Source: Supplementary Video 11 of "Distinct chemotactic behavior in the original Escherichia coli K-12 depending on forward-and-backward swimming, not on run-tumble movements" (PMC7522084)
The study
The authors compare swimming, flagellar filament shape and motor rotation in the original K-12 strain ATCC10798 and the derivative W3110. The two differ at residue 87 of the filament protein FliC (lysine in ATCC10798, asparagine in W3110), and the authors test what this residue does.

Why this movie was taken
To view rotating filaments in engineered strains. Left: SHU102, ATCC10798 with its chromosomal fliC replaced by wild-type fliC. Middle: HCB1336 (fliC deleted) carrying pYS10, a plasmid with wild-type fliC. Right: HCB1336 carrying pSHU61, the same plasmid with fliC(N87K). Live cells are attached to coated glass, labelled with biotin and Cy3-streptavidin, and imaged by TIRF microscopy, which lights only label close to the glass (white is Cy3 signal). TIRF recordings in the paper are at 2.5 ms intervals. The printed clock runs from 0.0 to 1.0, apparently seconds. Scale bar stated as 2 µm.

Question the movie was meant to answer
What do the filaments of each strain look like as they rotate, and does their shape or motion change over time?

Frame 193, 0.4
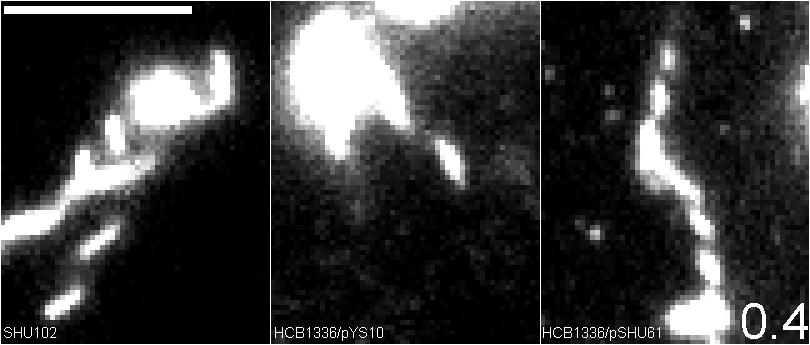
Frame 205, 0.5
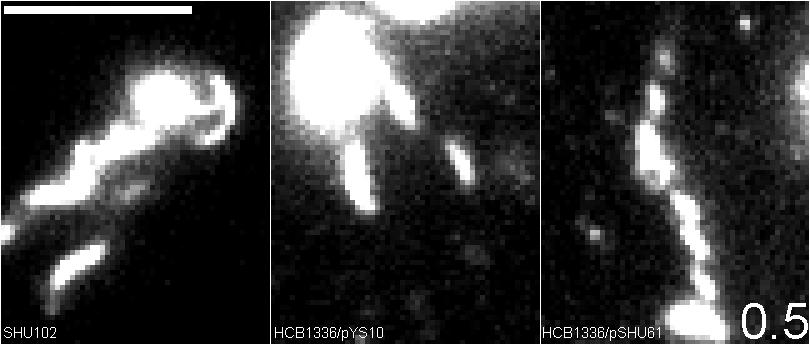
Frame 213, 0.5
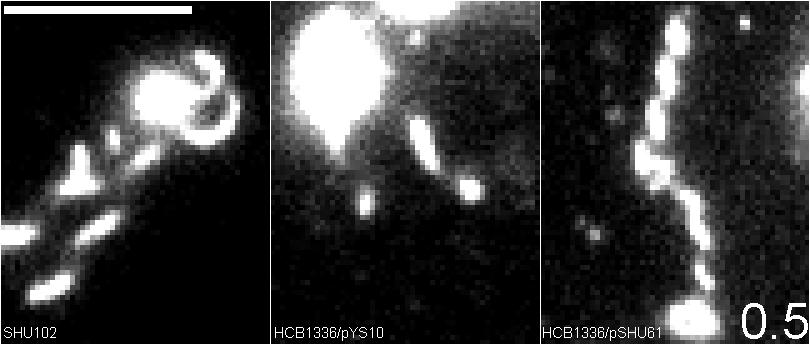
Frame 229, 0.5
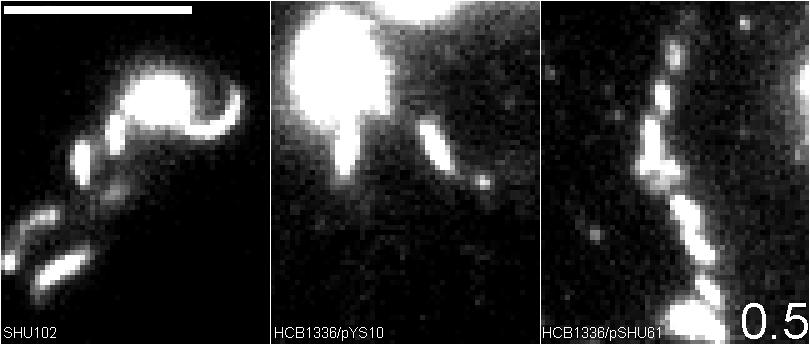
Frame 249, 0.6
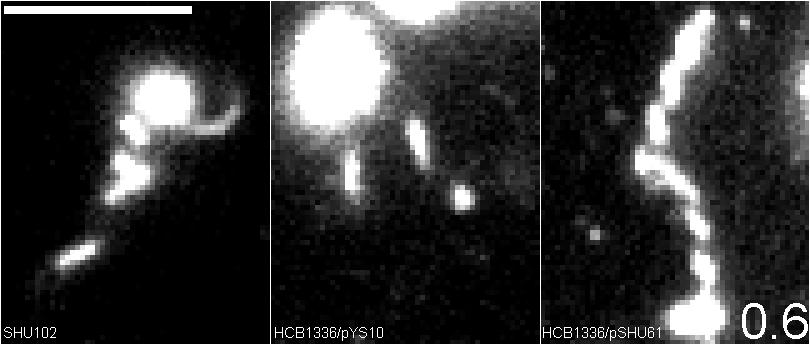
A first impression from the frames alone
A reversed motor drives an unchanged left-handed helix for tens of milliseconds before loops and short-pitch turns replace it. Seen: the widely spaced turns stop moving outward near frame 220, then travel toward the cell with their normal slant and spacing. The normal turn is still present at frame 253, and loops close to the cell replace it by frame 264. Established: clockwise torque promotes semicoiled and curly forms. Inference: the motor reverses first, and the filament holds its normal form for roughly 80 ms (about five turns at 70 per second) before converting. The delay may measure the time for torque to build in the hook and filament, or a nucleation barrier for asparagine FliC. Overlap with a third filament is the main uncertainty.

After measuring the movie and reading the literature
Reversed flagellum keeps its shape before converting
When a flagellum of this bacterium reverses, its wave turns round and runs back towards the cell with the old left-handed shape for a short time before that shape is lost, and the same paper already shows this order of events in another strain.

What could not be tested comes first. The base of the filament is hidden, so the moment conversion starts is unknown; the later loops cannot be assigned to it with certainty; and no movie varies viscosity or torque.

The observation itself holds. The outermost filament below the SHU102 cell carries turns outward at 73-77 Hz until about frame 217. They stand still at frames 221-222 and then travel towards the cell, at 35-42 Hz at first and about 89 Hz by frames 230-236. Speed passes smoothly through zero and new turns enter from the tip, so this is neither aliasing nor dragging. Spacing (86 px, then 85-95 px) and most slants are unchanged. A neighbouring filament does the same slightly earlier, and so does a W3110 filament in Video 6: three of three sustained reversals examined. Only the W3110 filament is then plainly seen in right-handed form.

The delay needs narrowing. The distal turn survives to frames 256-257, 88 ms and about four reverse turns, not five, and it nearly disappears at frames 243-246. The part near the cell is dim from frame 229, loop-like signal appears at 248-251 and clear loops at 257-267. Conversion may have begun at the base after 20-35 ms and spread outward. Video 6 also speaks against a fixed 80 ms wait: opposite slant is present within 35 ms. A filament in Video 5 reversed by about 0.7 turn, stalled for about 60 ms and resumed without converting, so reversal does not always lead to conversion, although a stalled filament may bear little torque.

The paper already prints the sequence for W3110: in Supplementary Fig 3 the direction switches and then helicity changes within 50 ms. For SHU102 the text says helicity switches with the motor, and Supplementary Fig 6 gives only rate and shape. What is left is a SHU102 instance with numbers for the speed ramp, turns and survival of the distal turn.

The ordinary account is most likely: the motor switches, speed builds over 25-35 ms, and right-handed form spreads from the base. A nucleation barrier or a role for asparagine 87 is untested; no sustained reversal of the lysine filaments occurs in this movie. The other papers I opened describe switching as causing the change, and the passages I read do not time the gap; the classic single-filament studies could not be opened. A useful follow-up would measure many sparsely labelled filaments with a visible base at several viscosities.

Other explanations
1. Aliasing: rejected, 0.01. 2. Whole-filament translation: rejected for f221-236, 0.03, because bands enter at the tip; partly true for f249-256, when the segment shifts 30-40 px inward. 3. Loops belong to another filament (short-pitch neighbour, or the arc right of the cell that fades f250-262) and B only left the lit layer at f257: about 0.3; not excluded. It leaves the reversal untouched. 4. Conversion began at the base within 20-35 ms and took until f257 to reach the tip: about 0.5; for: dim proximal part from f229, Video 6 by 35 ms; against: no short-pitch turn can be assigned to B before f248. 5. Nucleation barrier of asparagine FliC: untested. The Video 5 filament that reversed 0.7 turn, stalled 60 ms and did not convert shows reversal alone is not always enough, but a stalled filament may carry little torque.

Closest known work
Nearest: PMC7522084 (source, opened), same sequence in W3110 at 2.5 ms. Left as new: a SHU102 instance and its numbers (speed ramp, about four reverse turns, distal survival about 88 ms). PMC3917375 (opened by passages): filaments scored normal, semi-coiled or curly in 100 ms windows, CCW identified from normal shape; too coarse for this lag. PMC7326100 (opened by passages): switching triggers normal-to-curly change; no lag seen. PMC11853445 (review, opened by passages): switch takes filament from normal to semi-coiled or curly; cites Turner 2000, Darnton 2007, Ko 2017, Ma 2022. Turner 2000 and Darnton 2007 could not be opened under the ids I recalled, so whether they time the lag is untested.

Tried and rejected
Aliasing and duplicated frames rejected. Translation rejected for f221-236. Phase of A is broken by overlap at f197-203 and is positive again after f226; only its stall and inward run are used. Peak spacings after f235 are contaminated (40-60 and 95-111 px) and dropped. Loop ownership by frame-by-frame continuity failed. Search for reversals in the other two panels found none; rate estimates in the middle panel are poor because only about one turn is lit. Six searches found no measured lag in E. coli.

